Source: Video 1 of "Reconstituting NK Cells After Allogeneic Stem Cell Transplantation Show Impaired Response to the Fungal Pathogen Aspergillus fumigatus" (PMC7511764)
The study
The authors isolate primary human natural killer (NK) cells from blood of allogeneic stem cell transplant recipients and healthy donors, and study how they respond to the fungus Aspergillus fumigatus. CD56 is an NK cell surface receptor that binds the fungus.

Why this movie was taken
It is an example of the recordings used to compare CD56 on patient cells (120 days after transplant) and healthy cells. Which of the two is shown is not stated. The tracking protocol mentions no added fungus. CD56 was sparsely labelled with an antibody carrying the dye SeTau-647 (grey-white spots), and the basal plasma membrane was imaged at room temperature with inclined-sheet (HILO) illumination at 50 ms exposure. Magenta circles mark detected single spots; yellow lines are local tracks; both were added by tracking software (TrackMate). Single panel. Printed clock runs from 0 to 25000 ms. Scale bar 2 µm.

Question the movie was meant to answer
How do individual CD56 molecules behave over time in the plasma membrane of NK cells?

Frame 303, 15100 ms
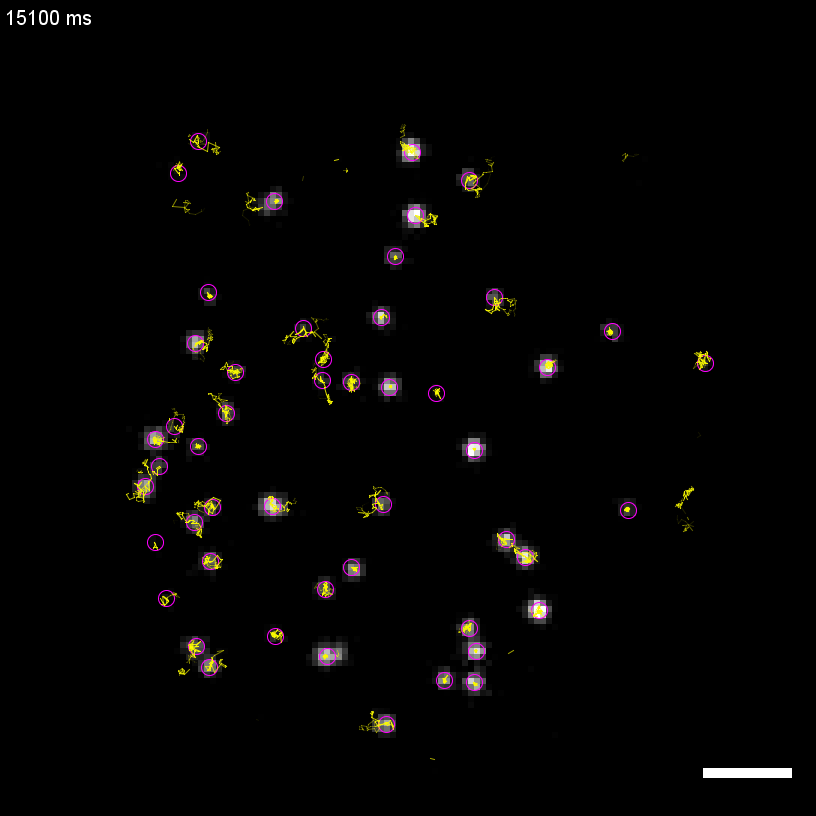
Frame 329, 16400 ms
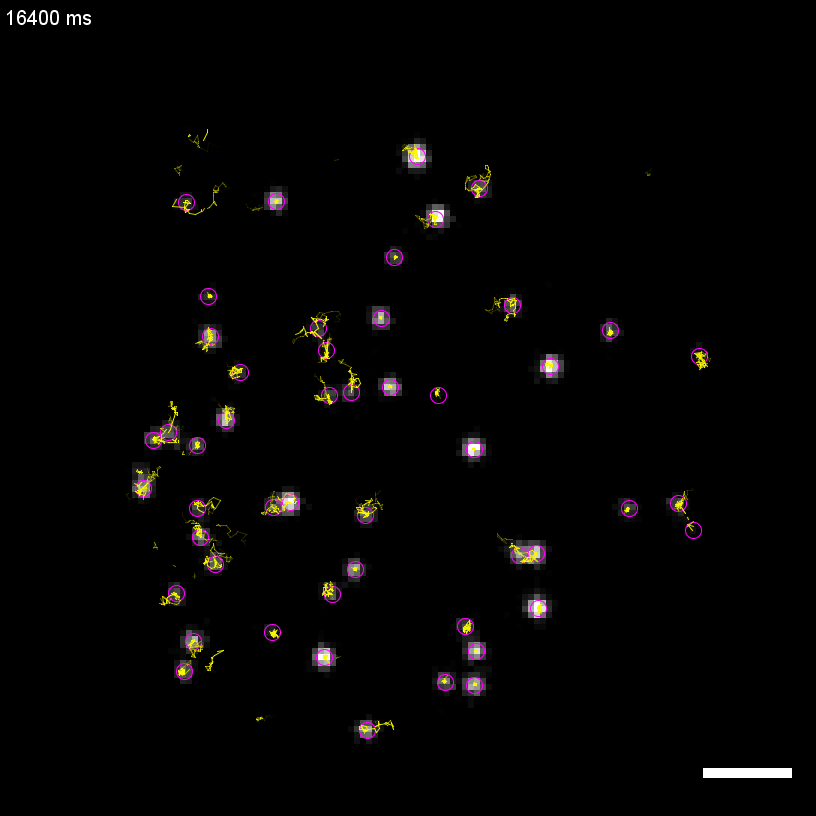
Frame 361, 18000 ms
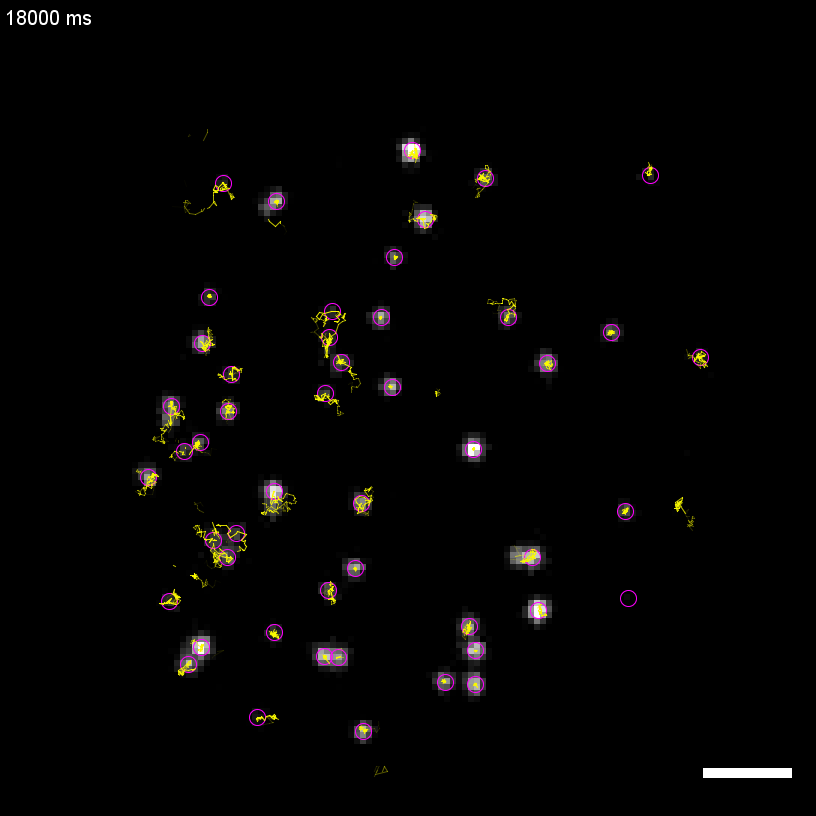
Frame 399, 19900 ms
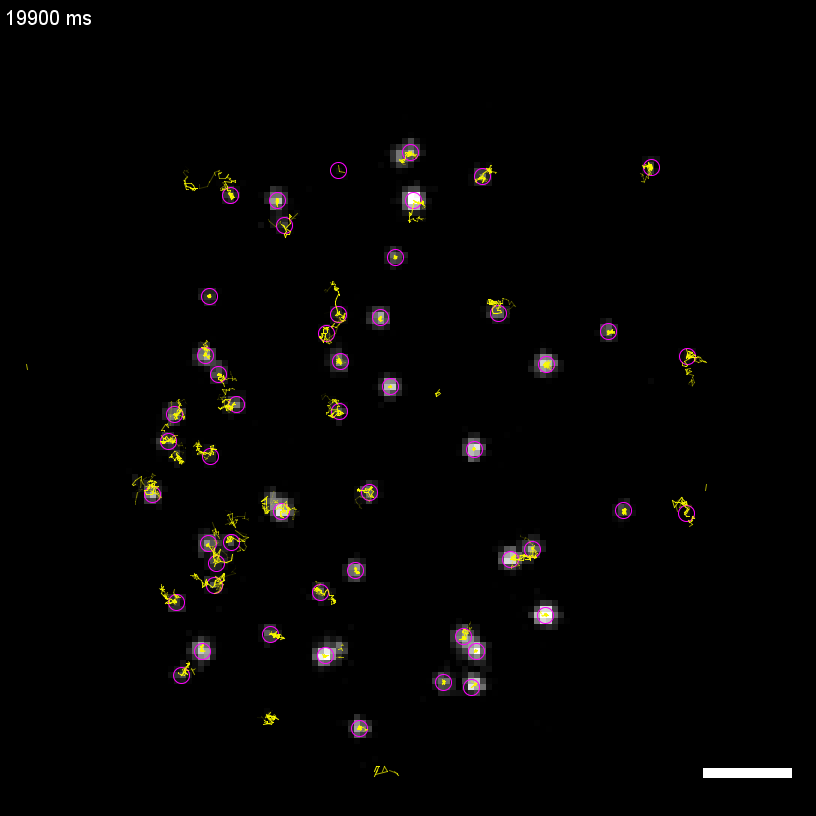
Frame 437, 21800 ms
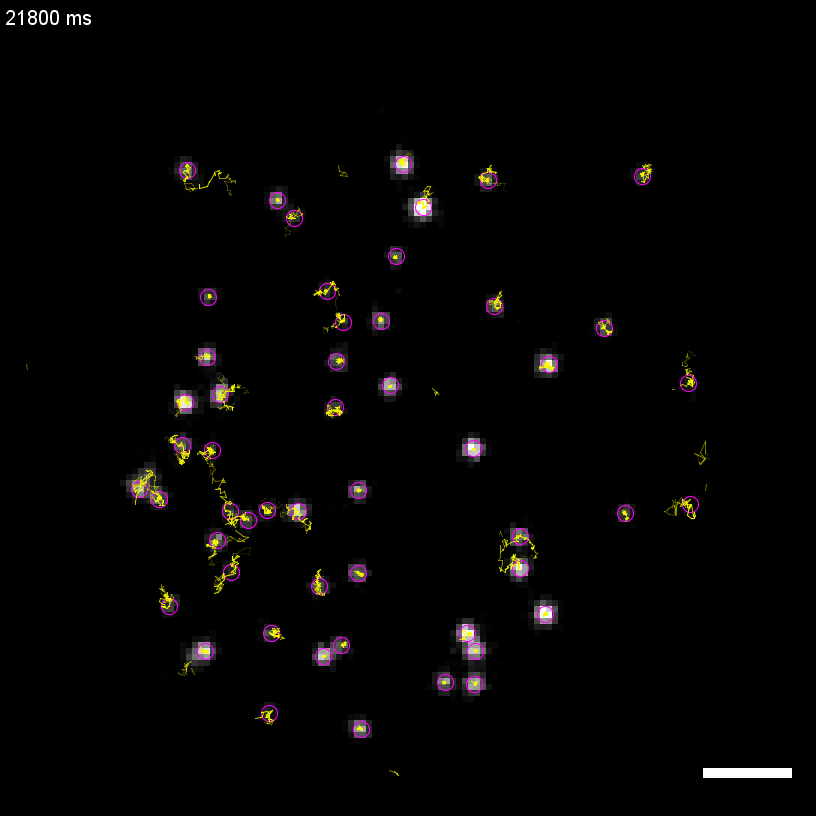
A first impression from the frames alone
A CD56 molecule held for about 17 s seems to come loose just after a mobile molecule reaches it. In the contact sheets this molecule keeps nearly one position, with at most about 0.1 µm of creep, from 0 ms to about 17100 ms. At 17850 and 18000 ms a second detected molecule sits about 0.3 µm away. After that the compact track fans out. By 19900 to 20000 ms the molecule at this place is displaced by about 0.3 to 0.5 µm, and it keeps wandering. The notes record capture and short pauses, but no late release of a long-held molecule and none that follows an encounter. Release by competition for an anchor, or exchange of the anchored receptor, would produce this. Chance timing, an identity swap between the two spots, or bleaching of the held one would look the same.

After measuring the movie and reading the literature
Held CD56 spot comes loose after a visitor
In one NK cell, one labelled CD56 spot stayed put for about 19 seconds and then wandered off, about half a second after a neighbouring spot had visited and left, but with only two clear releases in the whole movie (one with a visitor, one without) nothing shows that the visit caused it.

The test that would decide the cause, whether held CD56 is released more often after encounters across many cells, cannot be run here: there is one cell and only two clear releases. In this cell the test is inconclusive.

The event itself is real. With the tracking overlay removed and camera pixels recovered, the spot is tethered for most of the movie: its mean squared displacement hardly grows with time and its creep is about 0.1 µm. From about 16 s mobile spots come in from the margin. One dim spot lingers about 0.3 µm away for roughly 2.2 s, at times unresolved from it, then leaves leftward. The held spot stays at its place with its old brightness (405 against 415) for 0.5-0.8 s, then moves off, reaching about 0.4 µm by frame 401 and leaving the site dark. Release therefore came after the visitor's departure, not just after its arrival. Two spots are visible during separation, so bleaching does not explain it. A swap while merged remains possible: the wanderer is dimmer than the held spot (268) and close to the visitor's brightness. Even so, the occupant of the site left.

The cause is untested. Encounters are not sufficient: three other held spots had neighbours within 0.5 µm for 8 to 17 s in total and stayed, although those neighbours may have been slow. Nor are they necessary: one clear release and four small hops had no encounter. Counting all six, rates are alike (1 in 45 s against 5 in 245 s). Counting only displacements over 0.24 µm, it is 1 in 45 s against 1 in 245 s, a ratio of about five in favour of the first reader, with shuffle p 0.19. A looser test also favoured neighbours (19 in 82 s against 10 in 291 s), but crowding confounds it. Exchange with the labelled visitor is contradicted, since the visitor left and the site stayed empty.

The neighbourhood filled from about 1.7 to 4.7 spots within 1.1 µm while the left edge moved in by about half a micrometre. A local change in the cortex could both bring visitors and loosen tethers; that is inference.

The paper plots per-cell diffusion and exponent in Figure 9 and leaves the bound fraction unshown; its supplement adds only video legends. Reversible tethering is known for LFA-1 and GPI-anchored proteins, and assisted dissociation for DNA-binding proteins. Video 2 could not test the finding.

Verdict: one long-held CD56 spot became mobile in one cell. This is a known kind of switching; the link to the visitor is unproven.

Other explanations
1. Encounter-triggered release (visitor loosens the held molecule): about 17%. For: release 0.5-0.8 s after a visit of about 2.2 s; the raw rate ratio of about five for full releases. Against: shuffle p 0.19; long companions of three other held spots without release; the spot stayed alone 0.5-0.8 s first. Those three neighbours may be slow or static, so they are weaker controls than a mobile visitor. Unlabelled CD56 is invisible.
2. Replacement at the anchor: about 3%. Against: the labelled visitor left and the site was dark after frame 399. An unlabelled replacer cannot be excluded.
3. Identity swap while merged: about 12%. For: unresolved frames, the dip at 358-360, and the dim wanderer. Against: a spot of the old brightness (405 against 415) stayed on the site after separation and was followed frame by frame into motion; amplitude partly recovered later (70-93 at frames 415-424). A swap would change which molecule left, not that the occupant left.
4. Held spot bleached and newcomer mistaken for it: about 3%. Against: two spots persist apart after frame 378; the 3-frame dip recovers.
5. Drift or tracking artefact: under 1%. Several other held spots stay within about 0.02-0.05 µm at the same frames.

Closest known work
Nearest is PMC2768823 (passages opened): LFA-1 on T cells switches between two mobility states through reversible cytoskeletal binding. Same kind of event; different receptor. I saw no encounter trigger.
PMC5691105 (passages opened): prion protein and Thy1 show immobilizations of a few seconds, with molecules proposed to join and leave clusters continuously. Same kind; other proteins and shorter holds.
PMC7021797 (passages opened): CD56 with SeTau647 antibody in 293T cells; same molecule and dye, ensemble mobility; no release event in the passages read.
PMC4507017 (passages opened): assisted dissociation and direct substitution of DNA-bound regulators in bacteria. Same proposed mechanism, different system.
PMC4648588 and PMC6514008 (abstract openings only): receptors with mobile and immobile states.
Left as new: one individually followed CD56 release after about 19.4 s in an NK cell. The encounter link would be new but is not shown.

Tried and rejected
Loose population test (3 s holds within 0.15 µm): 0.23 releases/s with neighbours (19 in 82 s) against 0.034/s without (10 in 291 s). This goes against my reading, but it includes duplicate tracks of one site and confined diffusers, so crowding and identity switches inflate it. Strict test on 18 long-held tracks: no difference counting small hops. Threshold and radius sensitivity with within-track shuffles: conclusion depends on release size; never below p 0.135. My earlier statement of equal rates was too strong and is withdrawn. A simple linker lost the index track at frame 256 and was replaced by a site follower. Single-spot fits were biased while spots merged, so two-spot fits were used. Video 2 was tried and cannot separate CD56 from actin. Cannot be run here: many cells, two-colour monovalent labels, actin with CD56 resolved.

